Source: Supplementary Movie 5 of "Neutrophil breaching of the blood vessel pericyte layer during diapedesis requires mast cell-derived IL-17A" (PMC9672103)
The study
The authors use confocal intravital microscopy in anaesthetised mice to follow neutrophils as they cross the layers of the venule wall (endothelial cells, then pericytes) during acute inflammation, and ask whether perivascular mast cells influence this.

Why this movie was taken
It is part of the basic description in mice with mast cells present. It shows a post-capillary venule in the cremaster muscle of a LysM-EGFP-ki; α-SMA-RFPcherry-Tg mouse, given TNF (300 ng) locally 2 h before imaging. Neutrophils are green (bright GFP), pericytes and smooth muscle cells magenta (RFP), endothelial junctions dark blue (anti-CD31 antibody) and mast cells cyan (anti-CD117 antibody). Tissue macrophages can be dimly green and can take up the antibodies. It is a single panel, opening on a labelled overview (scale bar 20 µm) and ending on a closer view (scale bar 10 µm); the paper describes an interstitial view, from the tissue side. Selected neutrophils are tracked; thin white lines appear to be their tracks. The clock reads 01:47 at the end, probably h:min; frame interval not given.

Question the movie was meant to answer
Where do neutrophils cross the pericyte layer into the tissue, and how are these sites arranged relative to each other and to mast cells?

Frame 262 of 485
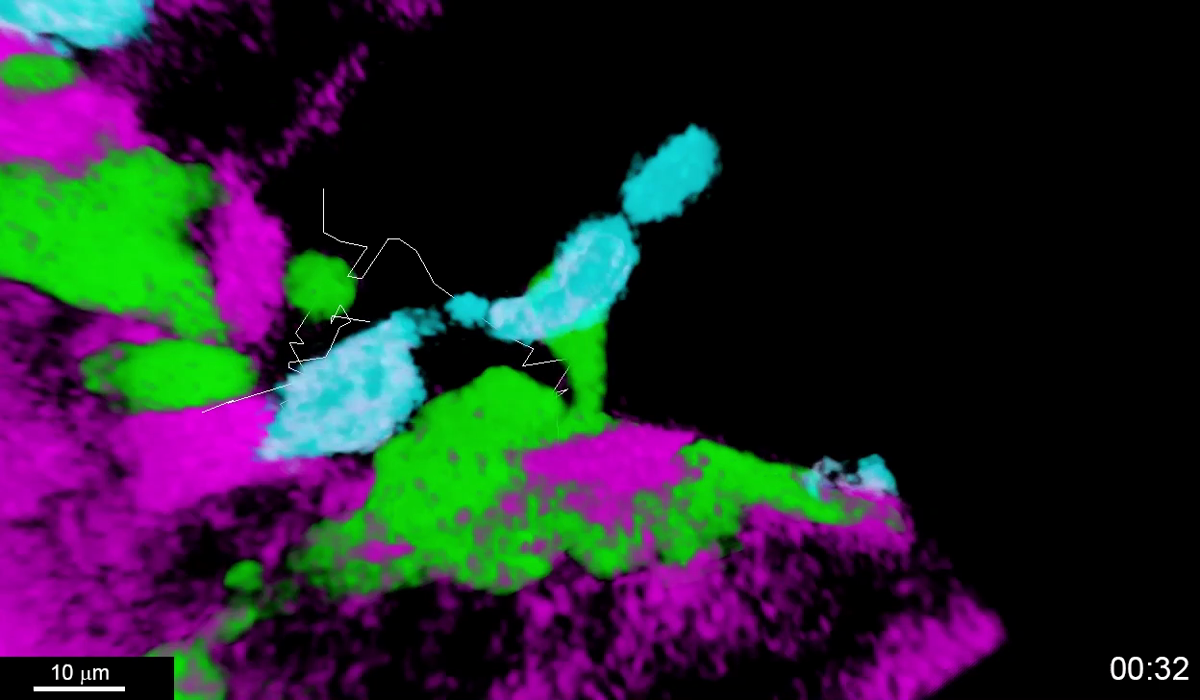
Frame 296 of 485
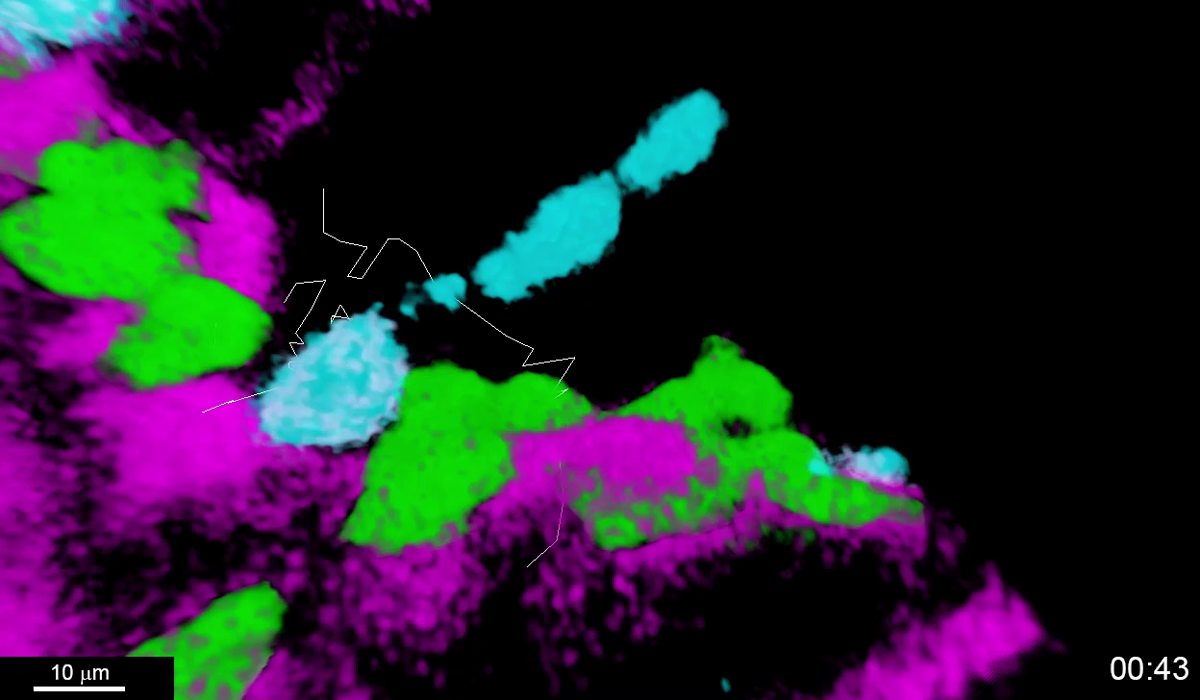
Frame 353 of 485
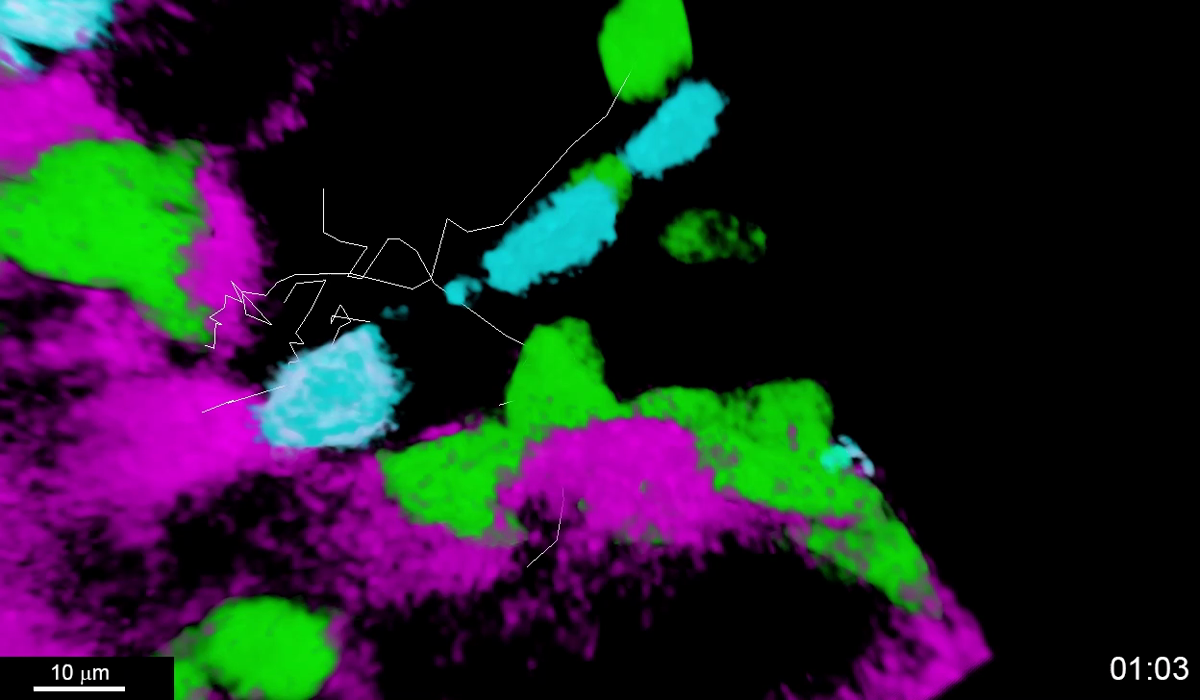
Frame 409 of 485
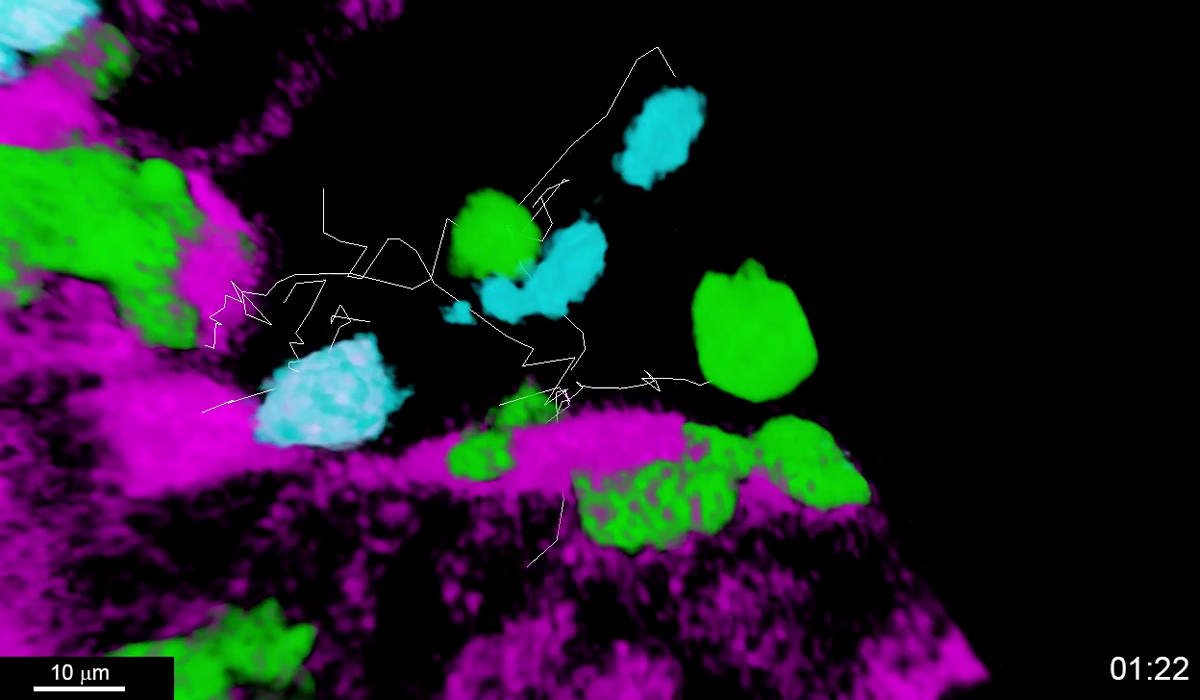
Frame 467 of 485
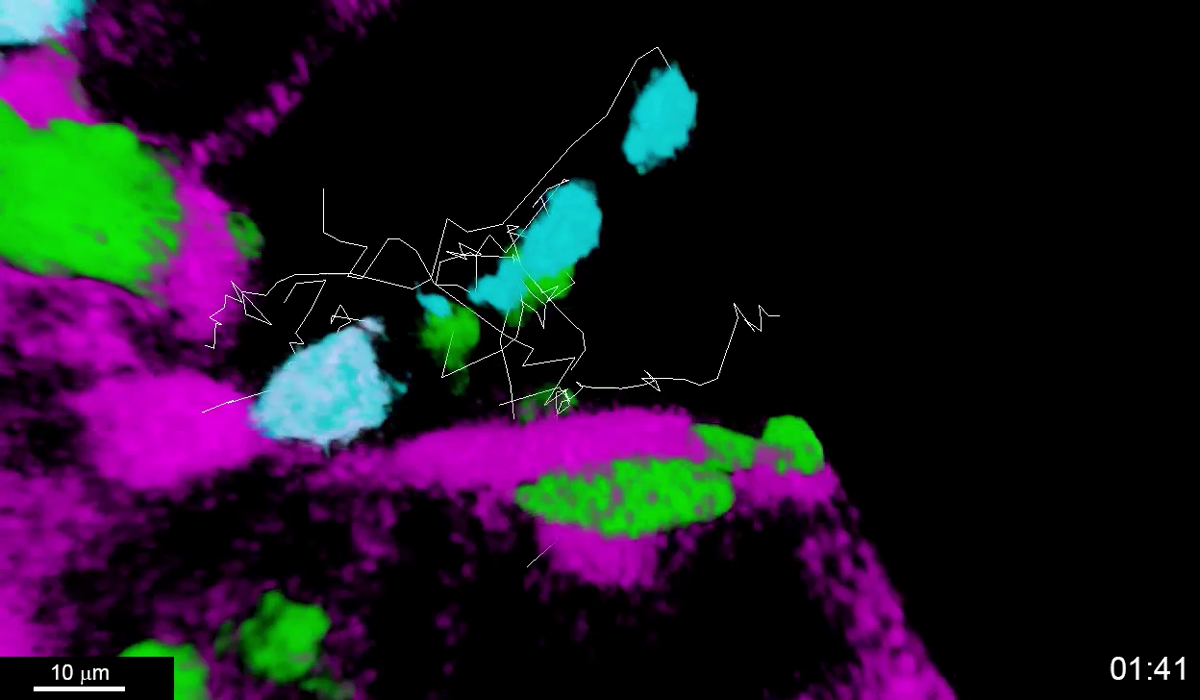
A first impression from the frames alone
Lift-off point differs from crossing point: two neutrophils detach at the same far end of the pericyte patch. Seen: GFP extends along the outside of the patch at 00:41–00:50 and a free neutrophil stands off its far end at 00:54. About 25 minutes later another cell, tracked from the shared exit, takes the same course and lifts off near the same place (01:11–01:20). Inference: the outer pericyte surface may be a crawling substrate with a preferred release point, adding a step after the sheath is crossed. At 01:16 the outer GFP also runs on around the patch edge, so some cells may instead leave at that edge.

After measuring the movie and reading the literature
Two neutrophils move sideways before leaving a pericyte
In one inflamed mouse venule, two of at least five white blood cells seen coming free of one pericyte first moved about 14-17 µm sideways along its outline and let go near the same end, while at least three let go at the shared exit, so a second, preferred release point is not shown.

A neutrophil leaving a venule passes between pericytes and then has to let go of the wall. The first reader proposed that two cells shared one exit but let go together at the far end of a pericyte patch, suggesting a preferred release point. The tests that would settle this, raw stacks for contact and integrin block for cause, cannot be run on these movies, and the count goes against a preferred point. Of at least five separations I could score, two were at the far end and three at or beside the exit.

For the later cell the sideways step is firm. The authors' track runs 14 µm parallel to the patch in about 10 minutes and then leaves it. The rear edge moves 9 µm as well, so the body translates. It is free by 01:19. The earlier cell is weaker. No track follows it; its bump shifts 17 µm right from ~00:34, but its rear does not advance steadily afterwards. It looks free at 00:52 and then touches the far-end GFP again for a few minutes. The two lift-off bases lie about 4 µm apart. Drift is 1-2 µm.

Other visits to the far end did not end in release. One body reached it at 00:07-00:12 on a strand from the exit and recoiled. Another flattened around 01:08 and a third stayed to the end. The visible patch ends there too, so a cell moving right must step off nearby.

The best reading is a variable hold after crossing: cells attached by body or tail extend, recoil or move along the outer wall until they come free. What is seen is sideways displacement then lift-off in projection, one cell firmly and one by continuity. Pericyte contact, tether and cause are untested. A second gap at the far end remains a real rival for the earlier cell; a dark gap at frames 294-297 and the paper's rendering of N#5 tapering back to the exit speak against it. The green was isolated by isosurface and shows cut edges.

Fig. 1i pictures both cells as N#5 and N#7 of one hotspot. Figs 1e, 2 and 7 have no detachment step, though the Movie 7 description mentions a cell staying on the pericyte surface. The nearest opened paper uses the same preparation and already reports aborted crossings, oscillations and late tail detachment; another reports prolonged elongation at shared exits. What remains new is a projected 14-17 µm offset in two cells of one venule. None of five other movies repeated it, and four could not test it.

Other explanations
1) Second gap at the far end, at least for A. For: a mottled GFP mass persists at x~700-830, partly beneath magenta; bumps merge with it (frames 285-291, 393-399); A touches it again at frames 327-331. Against: a dark hole separates A's bump from it at 294-297; A's peak arrives from the left; Fig. 1i draws N#5 tapering to the exit. About 22% for A, below 10% for B.

2) True preferred release site at the patch edge. For: two lift-offs ~4 µm apart. Against: 3 of at least 5 separations were elsewhere, about 3 of 5 far-end occupations did not release, and the visible patch and rendered volume both end near there (x~720 and ~820-900), so any right-moving cell must step off nearby. About 8%.

3) Masking or identity error. GFP was isolated by Imaris isosurface; straight cut edges at frames 392-396; adjoining cells fuse. Limits A, not B's track. About 8% as the full explanation.

4) Drift: rejected, 1-2 µm against 14-17 µm.

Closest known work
Nearest: PMC13694715 (opened in passages; GPR84, Lyz2-EGFP; Acta2-RFPcherry mice, TNF cremaster, confocal intravital). Same preparation; treats detachment from the wall as its own step and counts aborted crossings and oscillations at the pericyte layer. Left as new: only a projected 14-17 µm offset between the exit and the place of release, in two cells of one venule; no such distance appeared in the passages read.
PMC6456621 (opened in passages): shared exit 'hotspot II', one neutrophil elongated for over 20 min before leaving, LFA-1 active at the trailing edge. Its perivascular crawling is inside the pericyte sheath; no sideways travel on the outer face in the passages read.
PMC10431918 (search abstract only): CD31 promotes uropod detachment of extravasating neutrophils.
PMC6303217, PMC3448630, PMC3608600 (search openings only): sub-endothelial crawling, pericyte gaps, low neutrophil binding to human pericytes in vitro. Proebstl 2012, cited in PMC6456621 for crawling on pericyte ICAM-1 before exit, was not opened.

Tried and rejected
Drift as cause: rejected by mast cell 1 position and patch outline. White line below the patch from ~frame 256 as a cell going back into the vessel: unsupported; it starts as an isolated point deep to the patch and grows upward towards the exit, so more simply another tracked cell approaching it. First outline kymograph: discarded, its median baseline failed beyond x=710; replaced in a check. Finding the same two cells in Movie 4: the corner lies outside its view. Steady whole-body crawling for A: not supported by its rear edge.

